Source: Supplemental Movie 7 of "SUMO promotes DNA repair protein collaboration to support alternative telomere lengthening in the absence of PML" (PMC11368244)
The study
The authors work on human U2OS osteosarcoma cells, which maintain telomeres without telomerase (the ALT pathway), and on a U2OS line lacking PML, the protein needed for PML bodies. They use a chemical dimerizer to bring chosen proteins to telomeres in living cells and follow what happens to both.

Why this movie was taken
It tests the DNA repair helicase BLM in PML knockout U2OS cells. BLM is fused to mCherry and eDHFR; the telomere protein TRF1 is fused to GFP and 3xHalo and marks telomeres. The dimerizer, which binds both eDHFR and Halo, was added after the first time point, so the first frame is the untreated state. Left panel: composite, BLM magenta and TRF1 green (overlap looks white); middle: BLM alone in grey; right: TRF1 alone in grey. Spinning-disk imaging, about 5 min between frames; the printed clock runs from 0 to about 152 min. Scale bars 5 µm. A box may mark a region of interest.

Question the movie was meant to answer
After the dimerizer is added, do the distribution of BLM and the number, size, brightness or movement of TRF1 foci change, and if so when and how?

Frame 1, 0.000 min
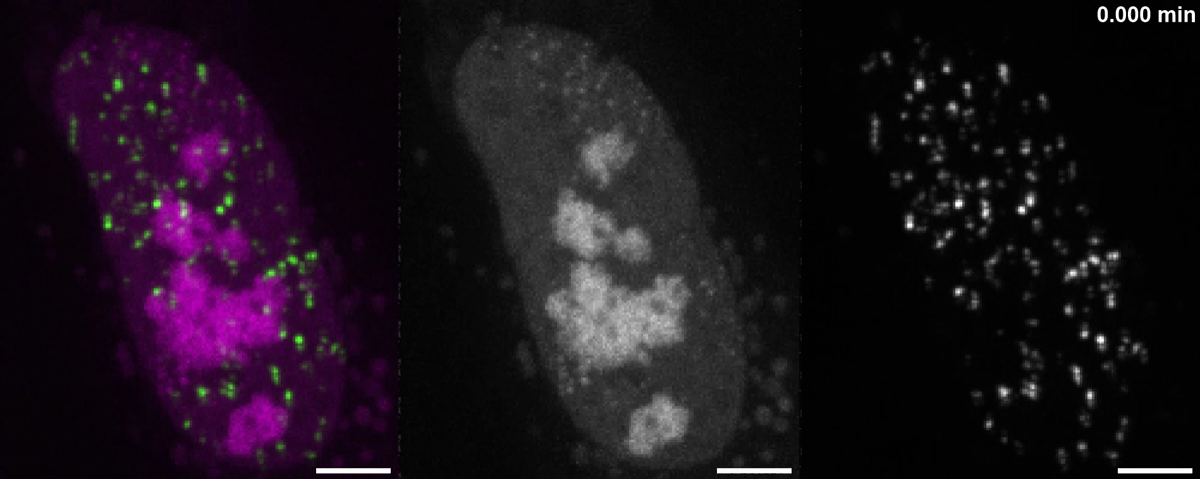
This U2OS nucleus keeps its telomeres without telomerase, by ALT, in which one telomere copies DNA from another by break-induced replication. In ALT cells this is known to occur largely in PML bodies that gather telomeres together, and BLM helps there by unwinding DNA and promoting telomere clustering (PMC11871798), and, with its TOP3A-RMI partners, by dissolving recombination intermediates. These cells lack PML, so the experiment asks whether BLM, forced onto telomeres by the dimerizer bridging eDHFR to the Halo tag on TRF1, can alter telomeres or bring them together without that scaffold.

Before dimerizer, the two proteins occupy mostly separate places. BLM fills several large, lobed bodies, almost certainly nucleoli, where BLM is known to act with RNA polymerase I on rDNA (PMC5042399), with a dimmer pool through the nucleoplasm and a few faint puncta. TRF1 marks on the order of a hundred or more scattered telomere foci of very uneven brightness, which fits the mixed telomere lengths of ALT cells. Many are not simple dots: some are elongated or form beaded chains, notably one at the left nuclear edge and a bent one between two nucleoli. Some of this stretching shares one direction and so is probably motion during acquisition, but the bent chain suggests extended or closely spaced telomeres already present. BLM shows no general enrichment at these foci, and the few that overlap nucleoli may simply lie above, below or against them. The nucleolar and nucleoplasmic BLM is therefore the reservoir that the dimerizer can draw on.

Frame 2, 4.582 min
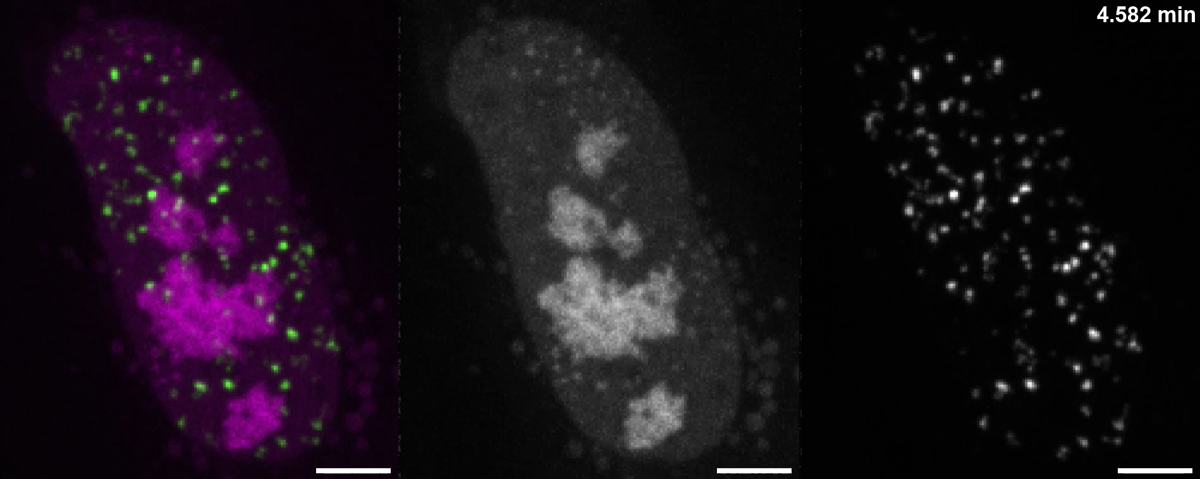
BLM capture has begun, but only weakly. About a third of TRF1 foci outside nucleoli now carry slightly more BLM than their surroundings, compared with almost none before treatment, so the dimerizer has entered the cell and started to bridge the two proteins. Each focus holds too little BLM to stand out clearly by eye. The nucleoplasmic pool has already dimmed by about a fifth while the nucleoli have lost only a few percent, which suggests that the first BLM comes from the freely moving nucleoplasmic protein. The nucleoli keep their shape and still hold most of it.

Telomeres remain numerous and dispersed, making only short local moves beyond the drift of the whole nucleus. Some close neighbours now look more compact, including a small group below the large nucleolus, but part of this could be less motion during acquisition, and ordinary chromatin jiggling could do the rest, so it is not yet evidence of clustering. TRF1 also still forms chains and tails between two nucleoli, at the left edge and near the lower right edge. They exist before BLM has loaded to any extent, so they are probably a feature of these telomeres rather than a product of tethered BLM.

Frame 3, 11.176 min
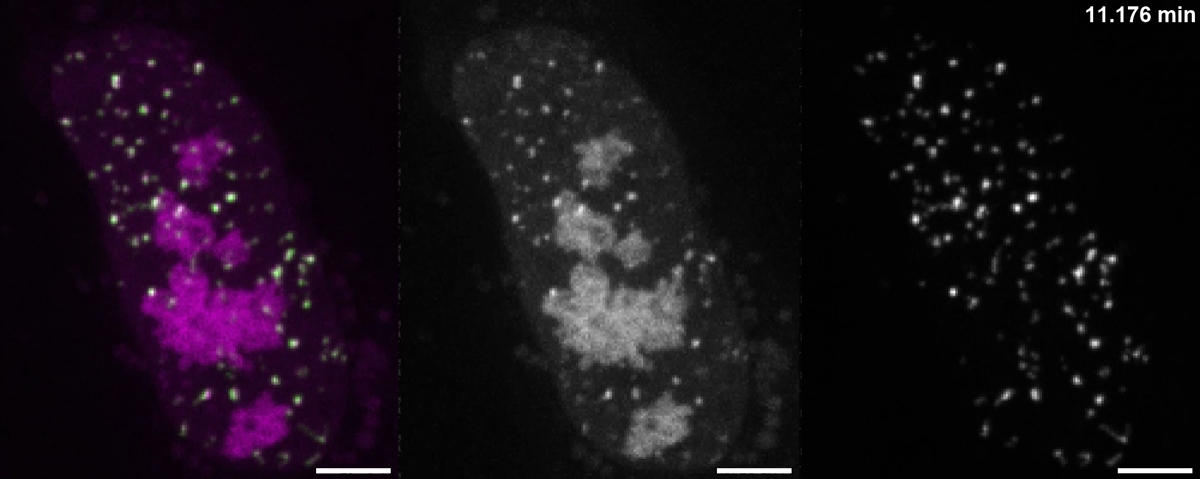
The dimerizer is now clearly working: BLM has been captured at nearly all visible telomeres, including many far from nucleoli. TRF1 foci with little or no BLM in the previous frame now carry matching BLM puncta, so bridging of eDHFR to Halo took effect mainly between about 5 and 11 min. The nucleoplasm has dimmed while the nucleoli remain bright, suggesting that freely diffusing BLM is being captured first and nucleolar BLM is released more slowly or replenished. Uneven loading probably reflects how much TRF1 each telomere holds.

Telomeres have not gathered broadly; foci remain numerous and dispersed. The chain between two nucleoli, bent before, is now a straighter thread, and the tail near the lower right nuclear edge has become an angled pair of threads. Because both sites already showed chains or tails before BLM loaded strongly, these threads are better read as telomeric chromatin that was already extended and is now changing shape than as something BLM has just created. Tethering between neighbours or unresolved adjacent foci could look similar.

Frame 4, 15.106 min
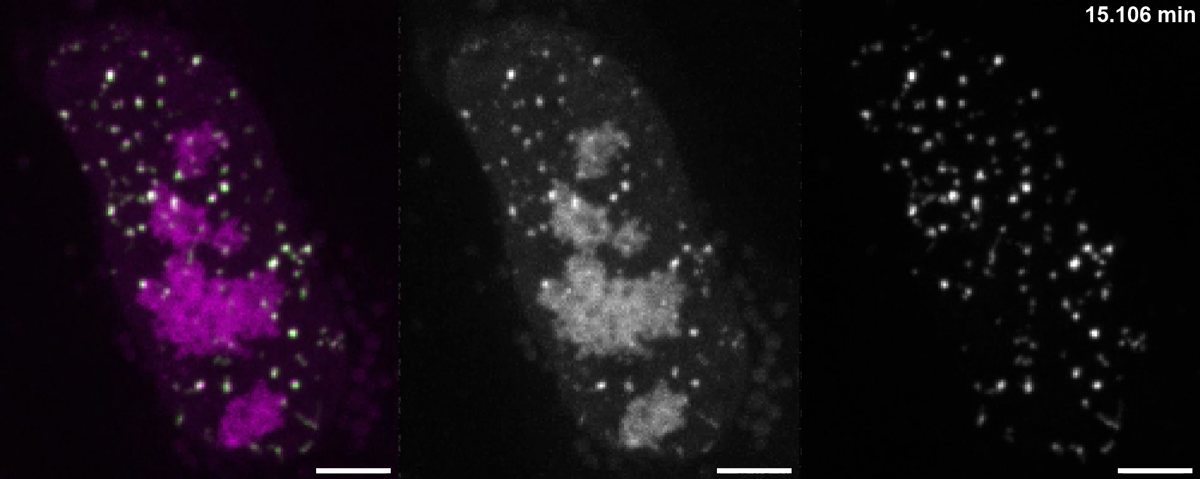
BLM continues to load onto telomeres, and the pace now looks slower than the abrupt capture seen by 11 min. Many BLM puncta are modestly brighter against a dim nucleoplasm, and the nucleoli keep their shape and most of their BLM, so nucleolar binding still competes well with recruitment to TRF1.

At the upper right shoulder of the large nucleolus, a first pair of telomeres has come together: two TRF1 foci about 0.7 µm apart at 4.6 min became one irregular signal by 11 min and are now one bright, elongated, BLM-positive focus. Telomere contact can therefore follow within minutes of loading, although this could still be reversible.

The TRF1 threads between nucleoli and near the lower nuclear edge persist, making blur during acquisition a weaker explanation. BLM is also faintly visible along the lower thread, consistent with a stretched telomeric fibre or a bridge between telomeres coated by TRF1 and its captured BLM. Since chains existed at these sites before loading, BLM's unwinding activity is not needed to explain them.

Beside the large nucleolus, several other telomeres have rearranged into a tight, partly connected group. This may be early local association, but individual foci are still resolved and telomeres elsewhere remain dispersed, so there is no nucleus-wide clustering yet.

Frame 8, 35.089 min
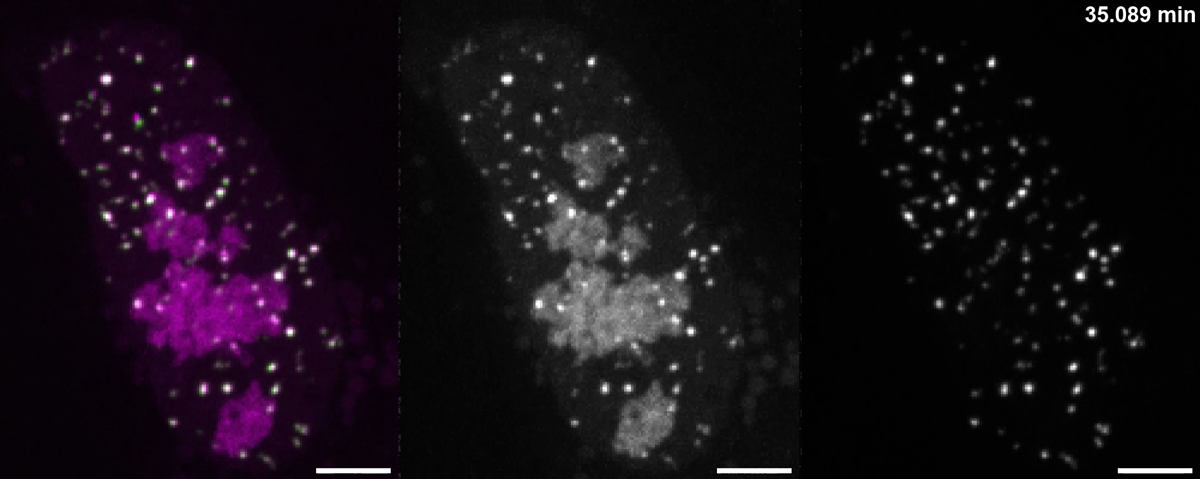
BLM keeps accumulating on telomeres, now as a steady build-up rather than a burst. Most foci have shifted toward a stronger BLM signal relative to TRF1, and telomeres lying over or against the nucleoli now stand out above nucleolar BLM. The nucleoli retain most of their BLM, so that pool is still far from emptied.

Telomere contacts are remodelling locally. The TRF1 thread at the lower nuclear edge has given way to separate puncta, and the one between nucleoli persisted to about 30 min, then became shorter and fainter. These were therefore probably transient stretches or tethers that retracted, broke or left focus. At the large nucleolus's shoulder, an elongated TRF1 signal has rounded into one bright focus, and a loose cluster near the right nuclear edge has tightened, consistent with close neighbours merging or compacting. The adjacent group that I called possible early association remains as separate foci, weakening that reading. Telomeres are still numerous and dispersed, so BLM loading clearly precedes any broad clustering.

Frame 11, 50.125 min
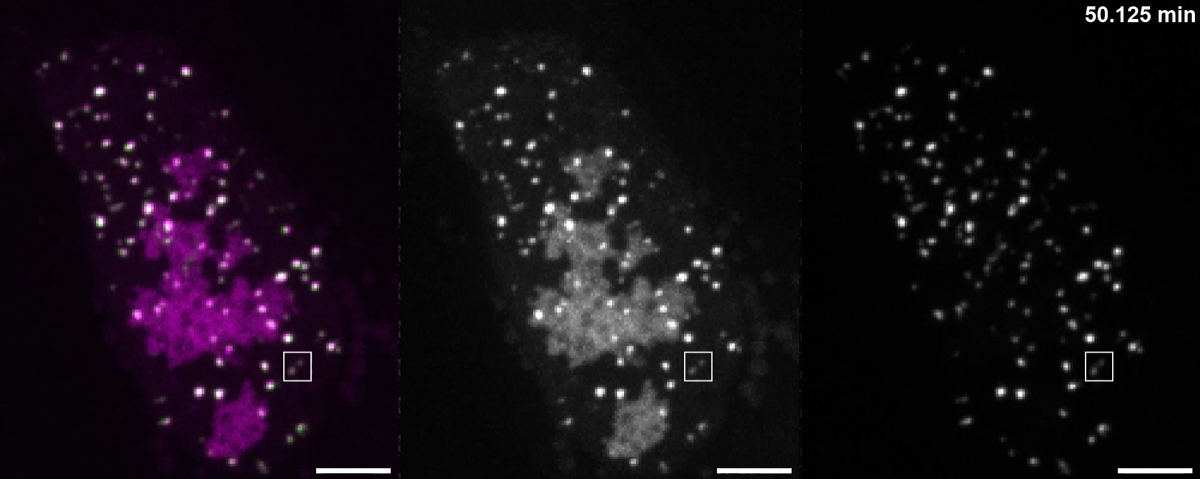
BLM-loaded telomeres are now joining with near neighbours, one small group at a time. Just below the large nucleolus, a short row of dim TRF1 foci became a close pair by about 40 min and a single, brighter, BLM-positive focus by 45 min, which persists at 50 min. This is best explained by coalescence, although stacking in depth could look similar. The boxed pair beside it has stayed close throughout the interval but remains two dim foci with weak BLM, making it a candidate for a later merger.

Individual telomeres have also become rounder. Clearly elongated TRF1 signals made up about three in ten foci at 4.6 min and are now fewer than one in five, so the telomeric chromatin at each site has probably compacted while BLM loaded, in addition to any joining between sites.

Other contacts are reversible. The TRF1 thread between nucleoli is extended again, so its earlier shortening was not a final break. The focus that rounded up at the large nucleolus's shoulder is elongated again, so that merger was incomplete.

BLM at telomeres is only modestly brighter and the nucleoli still hold a large pool. Most telomeres remain dispersed, suggesting that contact depends on short-range chromatin motion, with loaded BLM perhaps helping neighbours stay together.

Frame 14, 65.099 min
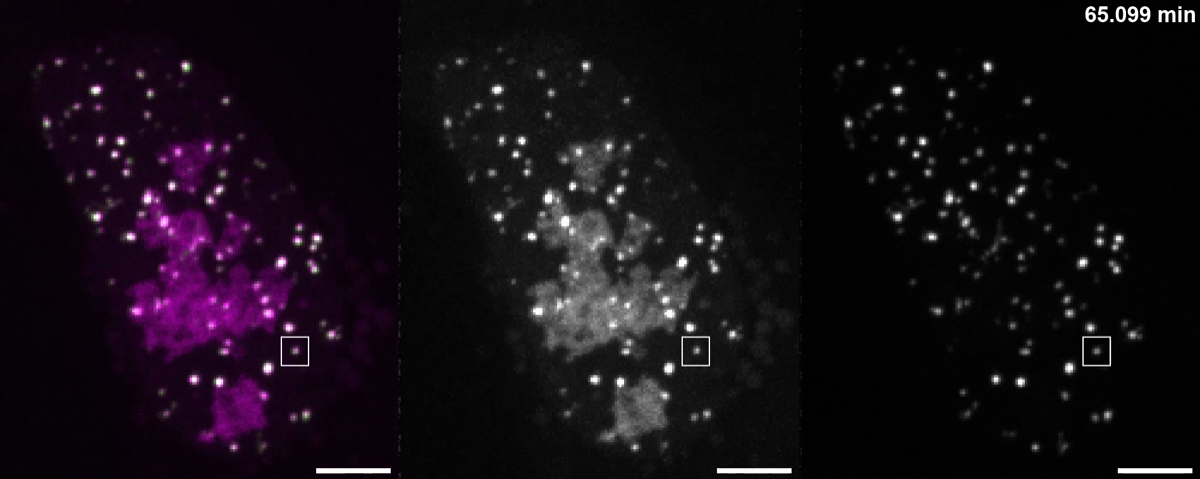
Telomere coalescence has now been caught in stages, at two sites. The boxed pair, flagged earlier as a merger candidate, drew into a touching, elongated doublet by 55 min, was a single dim focus by 60 min, and is one compact, brighter, BLM-positive focus at 65 min. Between the box and the lower nucleolus, two stronger foci, about 1.4 µm apart at 50 min, stayed apart through 55 min, touched by 60 min and are now one bright focus. That focus contains nearly all of the pair's combined TRF1 signal, so neither telomere simply left focus. Approach, contact, rounding-up and conserved signal favour true joining over chance stacking in depth. BLM-bearing telomeres probably meet by local chromatin motion and then stick, so PML is evidently not required for this joining.

Closeness alone does not produce joining: near the lower right nuclear edge, two BLM-bearing foci have stayed about 1 µm apart throughout this interval without merging. The TRF1 thread in the nucleolar region persists and now carries clearer BLM, and fine threads extend near the left edge, consistent with stretched telomeric chromatin. Most telomeres remain dispersed, and nucleoli still hold abundant BLM.

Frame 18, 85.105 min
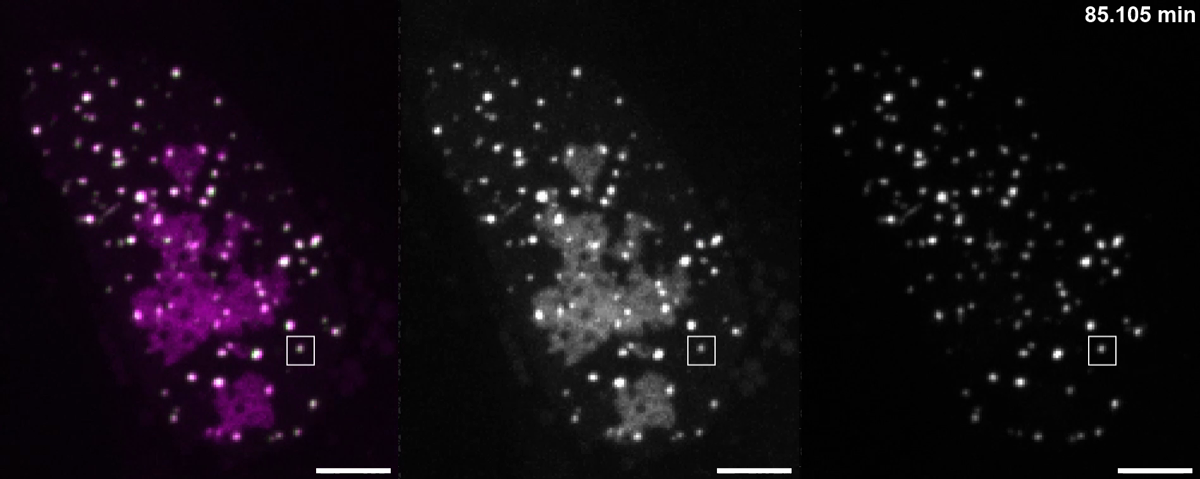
The telomeres joined by 65 min are holding together, which strengthens the case for fusion over chance overlap. The boxed focus stays single and BLM-positive through 85 min. The merged focus between the box and the lower nucleolus also stays single, even as it shifts toward the large nucleolus between 80 and 85 min, so its telomeres appear to travel as a unit.

Joining continues locally. At the right nuclear edge, two neighbours became one bright, elongated BLM-positive signal by 70 min and have stayed together, though they have not fully rounded up. Nearby telomeres do not always stick: the pair near the lower right edge has moved steadily apart.

The thread between nucleoli has collapsed into short, compact signals, while the left-edge thread persists and now clearly carries BLM, consistent with stretched telomeric chromatin under tension. Nucleoli still retain abundant BLM. Most telomeres remain dispersed, so clustering is probably limited by how often neighbours meet, rather than by BLM supply.

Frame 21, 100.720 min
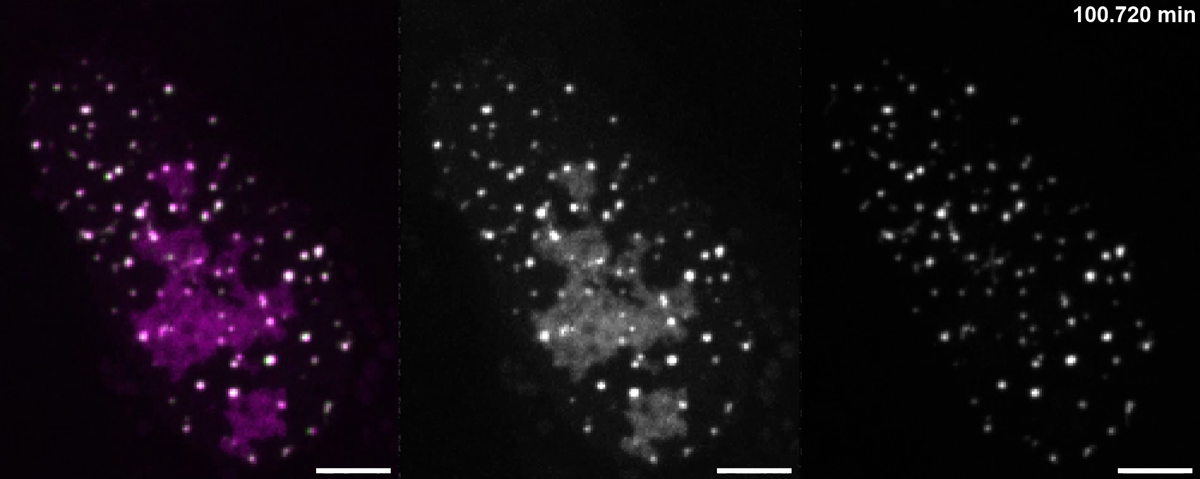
Telomere joining continues as occasional local contacts, while the joined telomeres mostly hold. The merged focus above the lower nucleolus stays single and BLM-rich, as does the bright signal at the right nuclear edge. The boxed focus fades in both BLM and TRF1 by 95 min, then partly recovers as one focus, more consistent with moving in depth than with separation. The number of visible foci drops by about a tenth in one step at 95 min, and nucleolar BLM dims abruptly by 100 min as the nucleus shifts. Both changes fit a change of focal plane, so the lost foci are not evidence of clustering.

On the right side of the large nucleolus, two close foci become one elongated BLM-positive signal by 100 min, a possible early merger. Below that nucleolus, a pair draws together at 95 min but is resolved again at 100 min, so contact alone is not fusion.

The left-edge thread lengthens and bends toward a bright telomere, then shortens, while fine TRF1 fibres re-extend within the nucleolar region. These telomeric fibres therefore probably stretch and recoil repeatedly. Nucleoli still retain abundant BLM.

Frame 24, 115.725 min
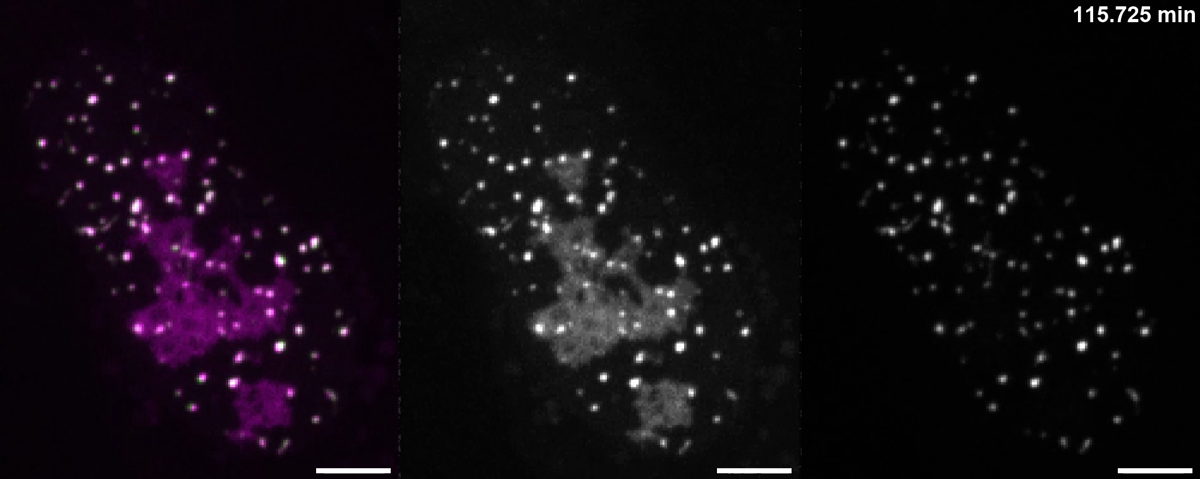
Telomeres keep making short-range contacts, and only some of them last. The BLM-bearing pair just below the large nucleolus, which touched and separated in the last interval, touches again by 105 min, becomes one signal by 110 min and remains a single, slightly elongated focus at 115 min. At that nucleolus's upper left shoulder, a bright telomere takes in its small neighbour by about 105 min, and the two stay together. Repeated collisions, some ending in adhesion, would explain this, although the joined signals have not fully rounded up.

The possible early merger on the right side of the large nucleolus was not a fusion: its elongated signal turns, then resolves into two BLM-positive foci by 110 min that remain apart.

The TRF1 thread near the left edge stays extended beside a bright telomere, and a fine fibre over the nucleolus lengthens, consistent with telomeric chromatin under tension. The nucleolus itself reshapes around a widening gap but retains abundant BLM, while most telomeres remain dispersed.

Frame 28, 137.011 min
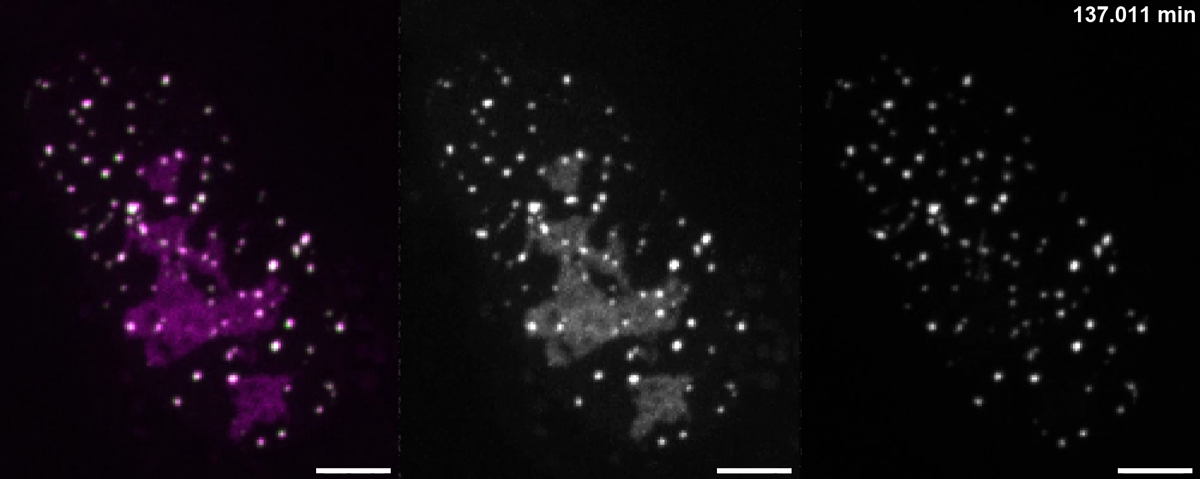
Telomeres are still joining by short-range encounters, and one small pair now completes the sequence in view. Between the large nucleolus and the lower nuclear edge, two BLM-bearing foci about 1.2 µm apart draw closer by 120 min, touch as an elongated doublet by 127 min, and remain one compact focus from 132 to 137 min, with about as much TRF1 as the two had together. This repeats the approach, contact and rounding-up seen around 65 min, so it is probably a real coalescence. A second encounter is under way at the right nuclear edge, where a dimmer telomere crosses toward a brighter one, touches it by 132 min and is now part of one elongated, BLM-positive signal.

The pair just below the large nucleolus, single at 115 min, separates again by 127–132 min and draws close once more, so that contact is still reversible. The joined telomere at the nucleolus's shoulder holds.

The left-edge thread now looks like a row of BLM-positive beads, perhaps a stretched fibre condensing locally or several small telomeric fragments. The nucleolar strand around the gap thins but still spans it, and the nucleolus keeps abundant BLM. Most telomeres remain dispersed.

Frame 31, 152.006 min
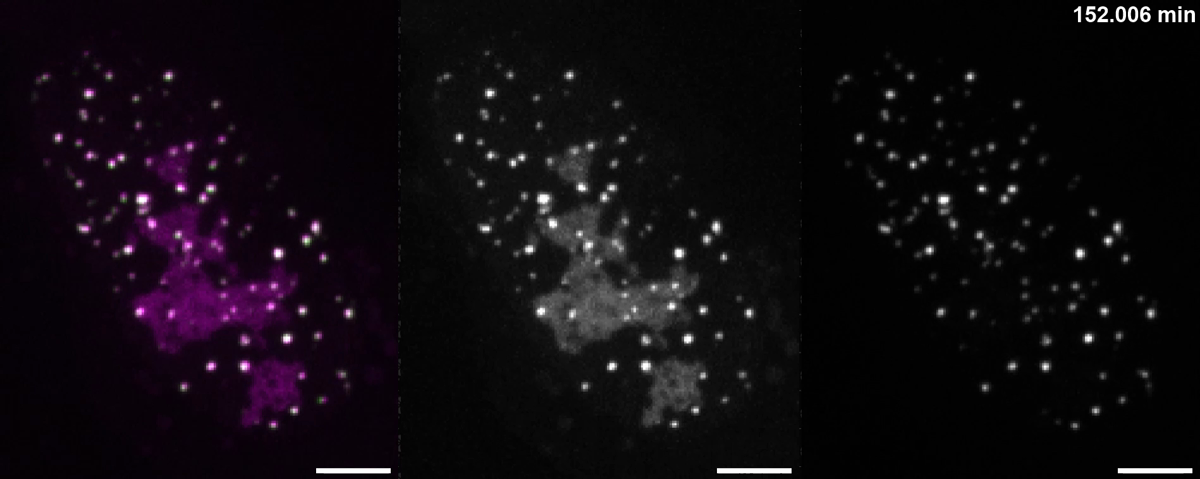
By the end of the movie, BLM remains on the telomeres, which have kept joining in small local groups without any nucleus-wide clustering. At the right nuclear edge, the telomere that absorbed a dimmer neighbour rounds up by 142 min and stays single, so this is probably another lasting merger; it remains resolved from the brighter elongated signal beside it. The reversible pair just below the large nucleolus is still double-lobed at 137 min, stays close and elongated through 147 min, and forms one rounder, BLM-positive focus at 152 min. Because this pair has separated before, one frame cannot show that it has fused. On the nucleolar arm beside the gap, two telomeres also draw into contact, and at the upper left shoulder small neighbours draw together against the large joined telomere.

The left-edge thread is now a shorter row of separate beads, which fits recoil or local condensation. The thin nucleolar strand retracts or breaks by 152 min, and the lower nucleolus looks more porous. Both still hold much BLM, but nucleolar signal is about half its starting level; release and bleaching cannot be separated here.

Tethered BLM therefore loads within minutes, and occasional lasting contacts follow over tens of minutes without PML. With no BLM-free or helicase-dead control here, BLM's role in joining, catalytic or otherwise, remains inferred.

